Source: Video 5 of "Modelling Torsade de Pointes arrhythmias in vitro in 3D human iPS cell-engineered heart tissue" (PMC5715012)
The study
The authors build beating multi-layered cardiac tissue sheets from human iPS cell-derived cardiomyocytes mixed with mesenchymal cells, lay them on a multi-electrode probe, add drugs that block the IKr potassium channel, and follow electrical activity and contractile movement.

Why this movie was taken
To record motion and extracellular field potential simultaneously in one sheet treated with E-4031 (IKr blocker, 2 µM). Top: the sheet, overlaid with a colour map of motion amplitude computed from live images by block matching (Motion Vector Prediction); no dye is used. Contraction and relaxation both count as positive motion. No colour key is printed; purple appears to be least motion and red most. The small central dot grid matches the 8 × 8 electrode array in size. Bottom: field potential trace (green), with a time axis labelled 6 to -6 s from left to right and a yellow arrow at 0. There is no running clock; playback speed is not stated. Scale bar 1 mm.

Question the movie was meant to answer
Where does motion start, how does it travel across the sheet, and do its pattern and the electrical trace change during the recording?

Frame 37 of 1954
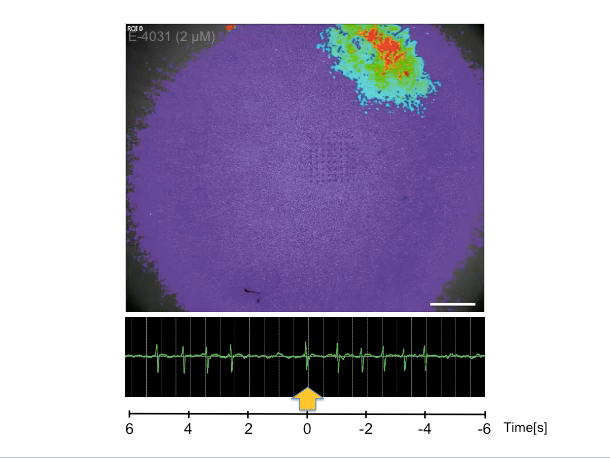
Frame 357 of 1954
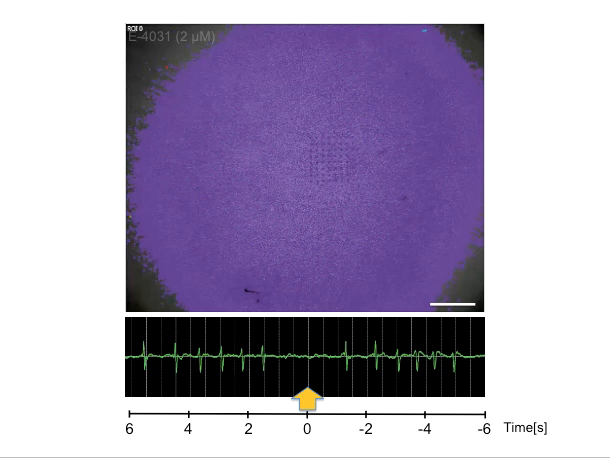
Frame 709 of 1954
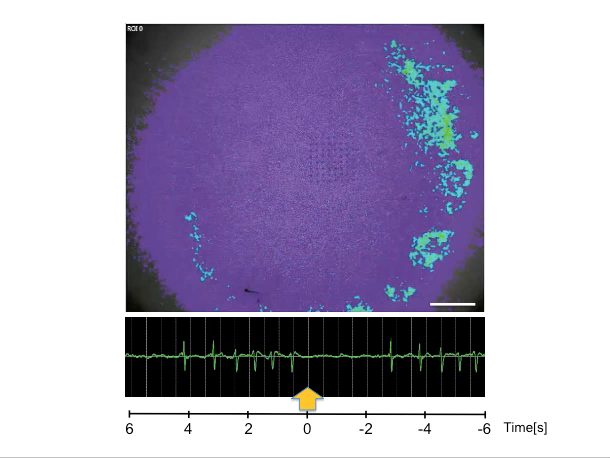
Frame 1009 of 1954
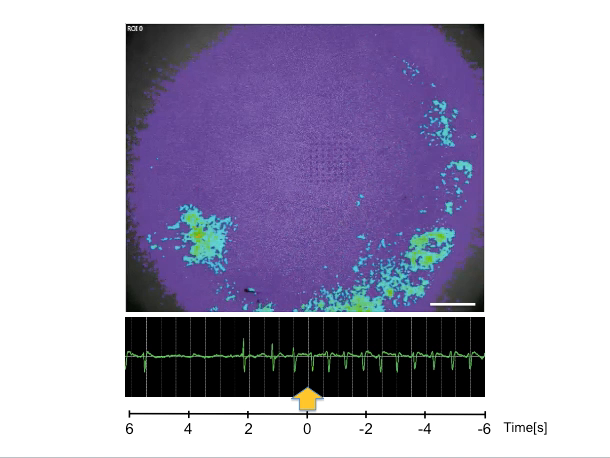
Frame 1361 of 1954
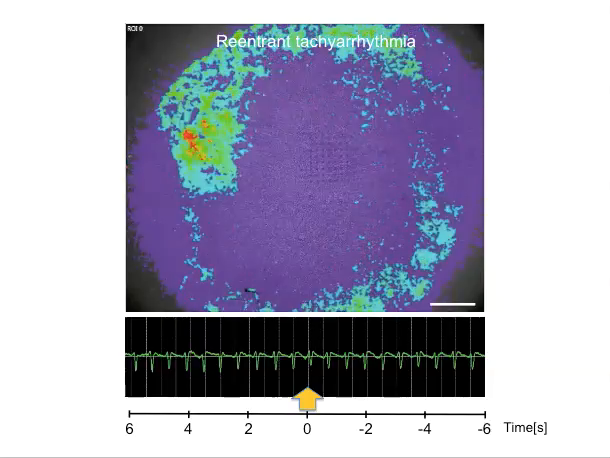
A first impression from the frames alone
Quadrant fails at about 1 s intervals but later follows every 0.6 s re-entrant lap. Seen: this quadrant moves in each run's opening beat and hardly moves from the second beat on, although the interval is then still about 1.0 s. The exception is part of it in run one's last beat. From about frame 1177 it moves, weakly and patchily, on every lap at about 0.6 s. Simple rate-dependent block predicts the opposite, with failure worst at the shortest interval. Established: IKr blockers tend to prolong the action potential most after slow rates or pauses (reverse rate dependence), and action potentials shorten gradually during sustained fast beating. Inference: the post-pause beat may leave the quadrant with very long recovery, so beat two blocks, and sustained fast beating then shortens recovery until the tissue conducts again. A direction-dependent version also fits, because failed beats would enter from two sides while re-entry enters from the rim only. If so, the pause and later adaptation matter more than rate alone.

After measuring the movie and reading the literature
Part of drugged heart sheet falls silent, then recovers
In one drugged sheet of human stem-cell heart muscle, one region moves on all three first beats after a pause, is still on 14 of the 17 following beats, and moves again on every detected lap once a circulating wave is established; whether it was electrically blocked or only mechanically still is not tested.

A place in heart muscle that stops conducting is the usual seed of a circling wave. This movie shows one sheet, under an IKr blocker, beating in three runs separated by pauses; the third run turns into re-entry. Voltage in the region of interest was not recorded, so block itself is not tested.

What is seen is clear. The upper-left quadrant moves on 3 of 3 opening beats (90-99% of its area). It is silent on 14 of the 17 later beats before re-entry, while half to three quarters of the sheet still moves, and it moves on 22 of 22 detected laps afterwards, weakly and patchily, about every 0.61 s. Three beats are partial: two at the end of run 1 (7% and 47%) and the last of run 2 (11%).

One number needs correcting. Only beat 2 of each run comes at about 1 s. Eleven of 14 silent beats come at 0.54-0.84 s, and about seven at 0.54-0.64 s, the interval that later succeeds. So interval alone is not the rule, but 'fails slow, follows fast' is too simple.

The pause may matter. The lag from contraction to relaxation is longest after it, about 28 frames, and falls to about 16. Against the reader's version, the neighbours have mostly shortened by beat 3 while the quadrant stays silent for 1, 2 and 5 more beats; its relaxation is not clearly longer than its neighbours' and ends before beat 2. Tissue that is truly blocked is also not beating, so it cannot adapt by beating fast.

Direction is a weaker candidate than I first wrote. A broad front crossed at 1173-1177, but a similar one failed at 1133-1141. The rim focus itself crosses the quadrant after every pause, and parts recover in two runs without re-entry. History-dependent block, perhaps helped by direction, fits best (0.45). Excitation without visible motion remains open (0.25): the centre is almost still during re-entry although field-potential spikes continue, and the left flank restarts with a falling delay that hidden conduction or a second focus could give.

The paper gives the transition one sentence and told a reviewer that resolution may be too low for its detail. Fig. 3 does not show this onset. Failure to enter a long-recovery island after a pause, then re-entry, is known in rabbit hearts (PMC10948600); transient block with rotors is known in human engineered tissue (PMC13710728). New is only the beat-by-beat silence and recapture, in one sheet. No other movie was measured for it.

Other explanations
(a) Excited but moving below threshold, 0.25. FOR: no voltage; in re-entry the central area is almost still (0.0007) while the EFP spikes each lap (electrode not stated); in run 3 the left edge restarts a falling delay after each rim beat (42, 36, 27, 20, 16, 12, about 3 frames; inference), as hidden slow conduction would give. AGAINST: a faster left source (30-36 frames against about 40) gives the same trend; the same sector moves clearly on 3 of 3 opening beats.

(b) Pure post-pause long recovery, then adaptation (reader's main version), 0.15. Right direction of change and partial late recovery; time course and the lack of longest relaxation in the sector speak against it.

(c) Foci at the edges of a depolarised or refractory sector, 0.10. FOR: separate left patch from about beat 3. AGAINST: sector relaxation is seen after the opening beat.

(d) Direction or front shape alone, 0.03. AGAINST: the same rim focus crosses the sector on 3 of 3 opening beats; parts recover in runs 1 and 2 without re-entry; 1 of 2 broad fronts failed.

(e) Display artefact, below 0.02. Local, 3 of 3 runs, other areas move in the same frames. The top of the sheet is cropped, so a path outside the picture cannot be excluded.

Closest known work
Nearest, PMC10948600 (opened): review including rabbit electrical-storm hearts. After a long pause and an escape beat, a premature beat fails to enter a long-APD island, re-entrant waves form at its edge and rotors circle it. Same: pause, local failure to enter, re-entry. Different: voltage map, rabbit; the passages read do not describe the island being recaptured. Left as new: the beat-by-beat silence (14 of 17) and later recapture (22 of 22 laps) of one sector in a human sheet, in motion only.

PMC13710728 (opened): human engineered heart tissue under an acquired long-QT condition; block where APD is long, wavebreak, rotors, return to continuous propagation, with voltage and calcium. Very close in system; I saw no post-pause per-beat series in the passages read.

PMC10411729 (abstract only): canine TdP, focal sources in short and re-entry in long episodes.

PMC7511828 (abstract only): field potential and motion vectors together in hiPSC sheets; a caution on motion as a proxy.

PMC5715012: the source (opened).

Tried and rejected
Texture registration under the overlay, to see whether the quadrant stayed contracted: shifts near zero, but codec residue changed the correlation and there was no usable positive control; no conclusion. Global threshold, repeated frames and pauses checked as artefacts and rejected. Clearly longer quadrant relaxation as the cause: not found at this resolution. Automatic onsets missed weak beats; some a check onsets pick up residual relaxation (e.g. 925, 621, 657, 1069, 1105). EFP spike detection missed or doubled a few spikes. Withdrawn from my first version: 'silent for 3 to 7 more beats after the neighbours adapt' (it is 1, 2 and 5) and direction as the best candidate cause.

